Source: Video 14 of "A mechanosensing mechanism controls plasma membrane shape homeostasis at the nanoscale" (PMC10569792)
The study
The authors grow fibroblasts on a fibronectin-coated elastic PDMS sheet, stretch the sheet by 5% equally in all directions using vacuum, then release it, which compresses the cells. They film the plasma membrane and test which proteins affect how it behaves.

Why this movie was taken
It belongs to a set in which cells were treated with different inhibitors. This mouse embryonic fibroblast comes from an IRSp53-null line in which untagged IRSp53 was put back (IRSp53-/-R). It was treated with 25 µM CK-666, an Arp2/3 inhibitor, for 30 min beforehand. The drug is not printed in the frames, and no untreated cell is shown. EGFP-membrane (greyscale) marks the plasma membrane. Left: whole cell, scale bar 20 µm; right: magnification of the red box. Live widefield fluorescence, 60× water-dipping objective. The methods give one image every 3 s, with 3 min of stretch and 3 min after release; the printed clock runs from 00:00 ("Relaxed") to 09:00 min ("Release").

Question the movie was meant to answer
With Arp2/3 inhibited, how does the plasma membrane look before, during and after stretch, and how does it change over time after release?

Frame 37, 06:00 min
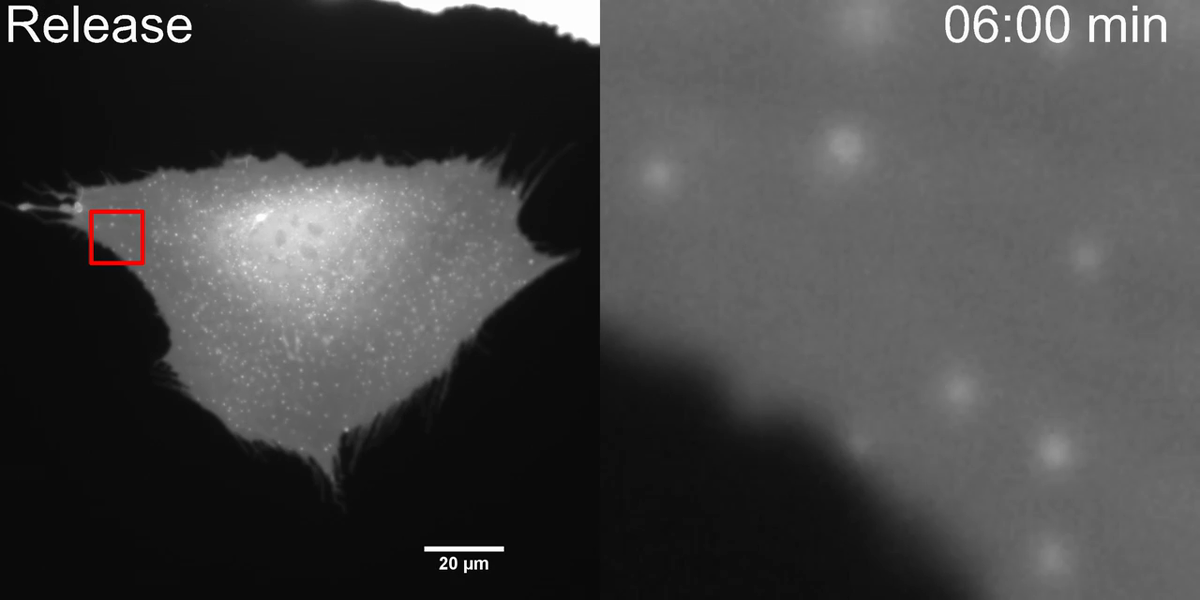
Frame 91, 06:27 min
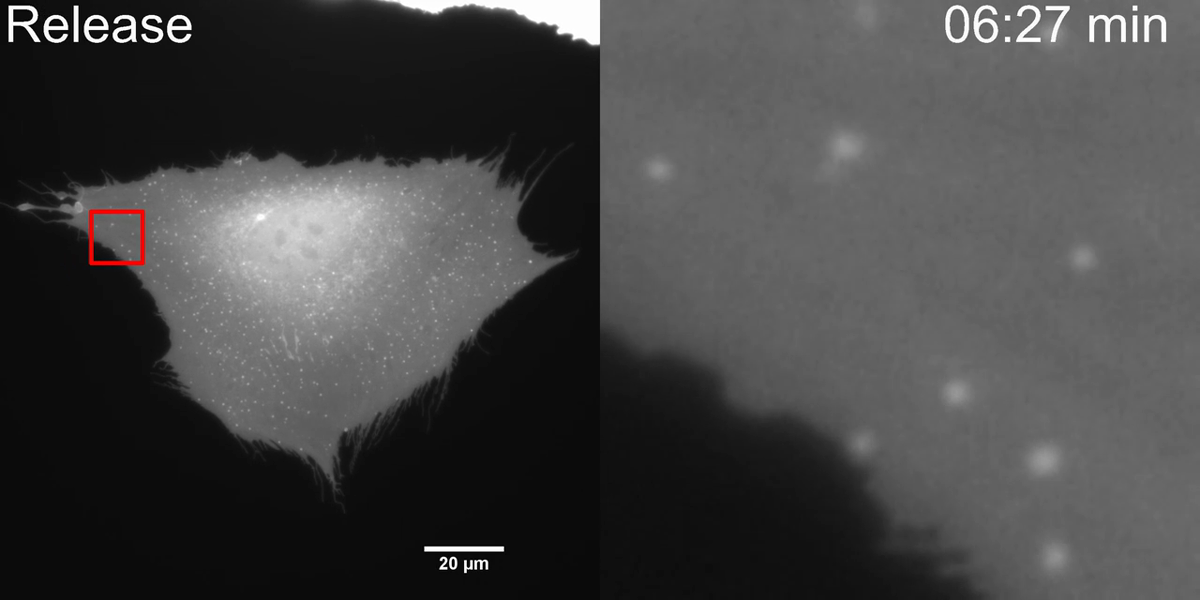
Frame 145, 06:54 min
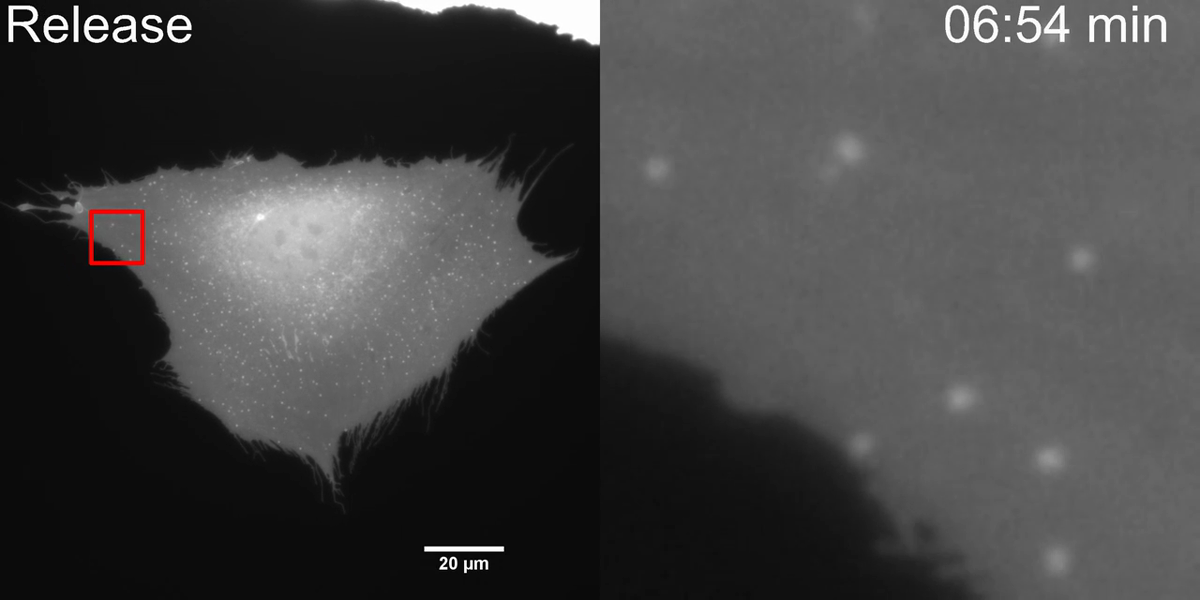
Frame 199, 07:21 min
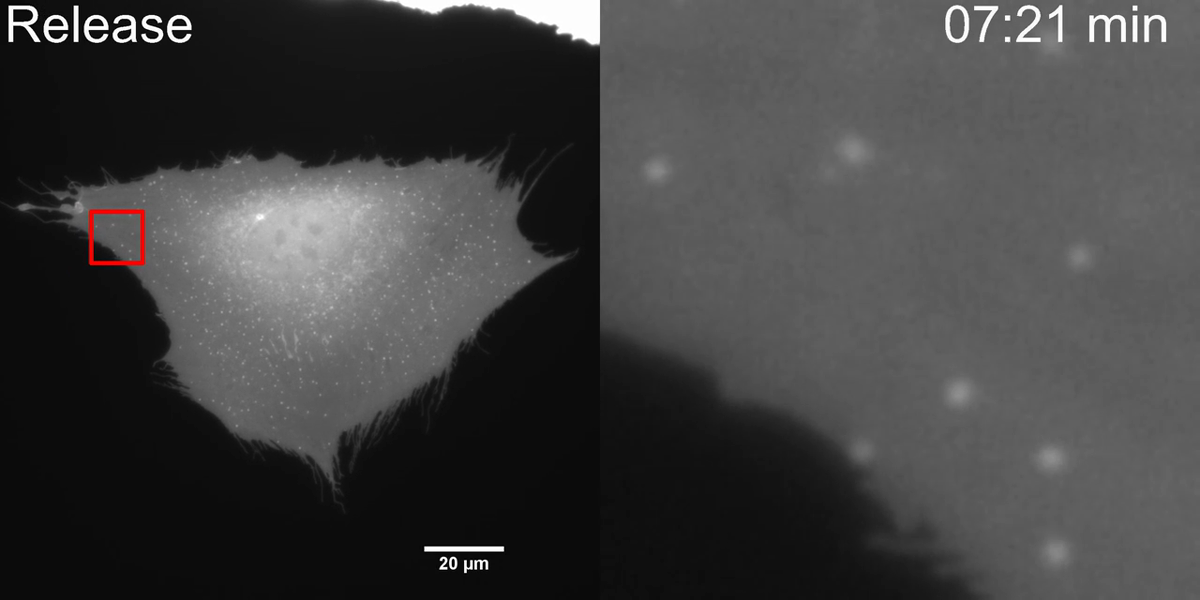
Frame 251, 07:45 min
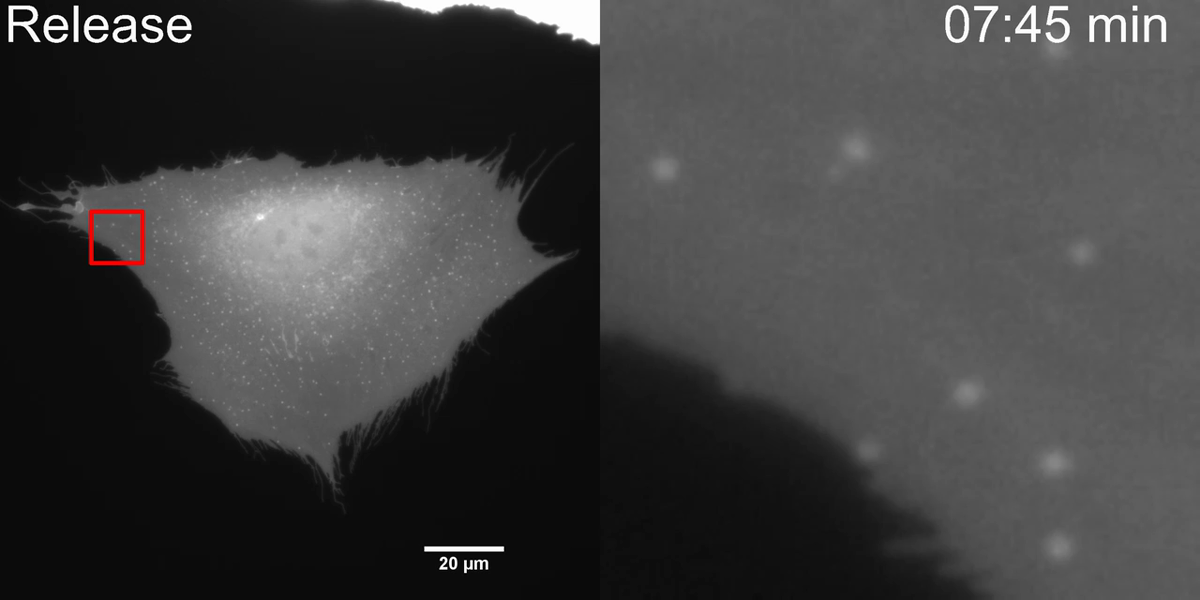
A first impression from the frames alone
Folds outlast release by three minutes with Arp2/3 inhibited. All seven peripheral folds seen just after release can be followed to the end, and spots still dot the cell at 09:00. Overall dimming is shared with the surrounding membrane. In other work comparable reservoirs are actively resorbed by about this time, so formation and clearing look separable: buckling needs little branched actin, while clearing probably does. Because this is one cell without a matched vehicle control, delayed versus blocked clearing cannot be settled.

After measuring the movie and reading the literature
Membrane buds linger when Arp2/3 is blocked
In one filmed fibroblast treated with an Arp2/3 inhibitor, all seven small membrane buds in the magnified area were still there three minutes after stretch release, as the source paper itself shows for this same cell and reports, against vehicle-treated cells, for its CK-666-treated cells.

When a stretched fibroblast is released, surplus membrane buckles into buds about 100 nm across, normally flattened within a minute or two. Do they outlast three minutes when Arp2/3 is inhibited?

What went against the claim comes first. Across the whole cell, my spot measure did not separate CK-666 from the formin inhibitor SMIFH2: 136 of 187 and 87 of 135 new spots kept at least half their contrast. Organelles resembling buds probably explain this, but I could not remove them. Also, 51 of the 187 CK-666 spots lost more than half. The tests that would prove the cause (inactive CK-689, washout, longer recording, Arp2/3 imaged at buds) cannot be run on this movie, and a search of the paper for CK-689 found nothing.

Within the magnified box the observation is firm. No bud is present during stretch; seven appear on release and seven of seven remain at 09:00. Measured against neighbouring membrane, which cancels bleaching, they keep 69-101% of their contrast, median 85%, repeated at 84% with stricter tracking. The first release image is out of focus, so later ones set the baseline. In the boxes of five other movies, detections keeping half their contrast number 3/11 (blebbistatin), 0/7 (SMIFH2), 3/14 (Wiskostatin), 2/11 (untreated human fibroblast) and 0/16 (IRSp53-FL), so the measure does detect clearing. The dimming is mostly shared with the membrane, with a slow further loss that fits delay better than complete block.

Persistence is seen; its cause is not visible in the movie. The reading that buckling needs little branched actin while clearing needs it is supported by the paper's data, not by this one cell. The authors report reduced resorption with CK-666 against DMSO, citing this movie. Figure 4D shows this very region with persisting buds beside a cleared DMSO cell, and Figure 4K-L gives P<0.0001, N=26 and 15 cells. Nap1 silencing leaves more buds at 25 s, and dominant-negative Rac1 slows clearing in human fibroblasts. Kosmalska 2015, opened, had already separated passive formation from ATP- and actin-dependent clearing.

The first reader's caveat about a missing vehicle control applies to the movie, not the study. The finding is real, correctly read and already published in its source; nothing is left as new except a weak hint of uneven loss.

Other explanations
1. Bleaching or display artefact: local normalisation removes it, and the same box measure sees clearing in 5 of 5 other movies. <2%.
2. Pre-existing puncta mistaken for buds: excluded for the seven boxed buds; still contaminates whole-cell counts. <3% in the box.
3. Box chosen by the authors because its buds persist: likely true in part, since the cell as a whole keeps less (136/187); it affects degree, not existence.
4. Off-target CK-666 effect or altered bud shape: not testable here; Rac1 and Nap1 data argue against. About 8%.
5. Slow clearing normal in this line: against it, three other inhibitor cells of the line in their boxes and four DMSO groups in Fig. 4. <2%.
6. Loss of edge ruffling or global tension as a contributor: two control cells show bright edges after release, this one does not; only looked at, not measured. 10-15% as a contributor.

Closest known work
PMC10569792 (source, opened): same cell, same result, with DMSO controls and statistics. Nothing is left as new.
PMC4490354 (Kosmalska 2015, opened): structures form passively; ATP depletion inhibits and cytochalasin D slows resorption without preventing formation. Same separation of forming and clearing; the passages read name cytochalasin D, not an Arp2/3 inhibitor, and describe reservoirs at the cell-substrate interface.
PMC7547731 and PMC6925243 (search openings only, a check, not opened): other membrane mechanoadaptation pathways.

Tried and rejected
The first zoom script stopped on an unsampled frame; redone, then repeated with spots required to be new after release and no re-centring on weak signal. That repair cleaned the box comparison but not the whole-cell one: SMIFH2 stays at 0.76, so I no longer use the whole-cell figures to separate the drugs. Corrected from my first draft: the edge values in a check are 0.74 and 1.24, not 0.79 and 1.24; and the remark that controls' visible buds fall to 0.02-0.4 is replaced by counts. A guessed PMC id was the wrong paper; found by search. Bleaching, saturation and, in the box, pre-existing puncta were tested and rejected.

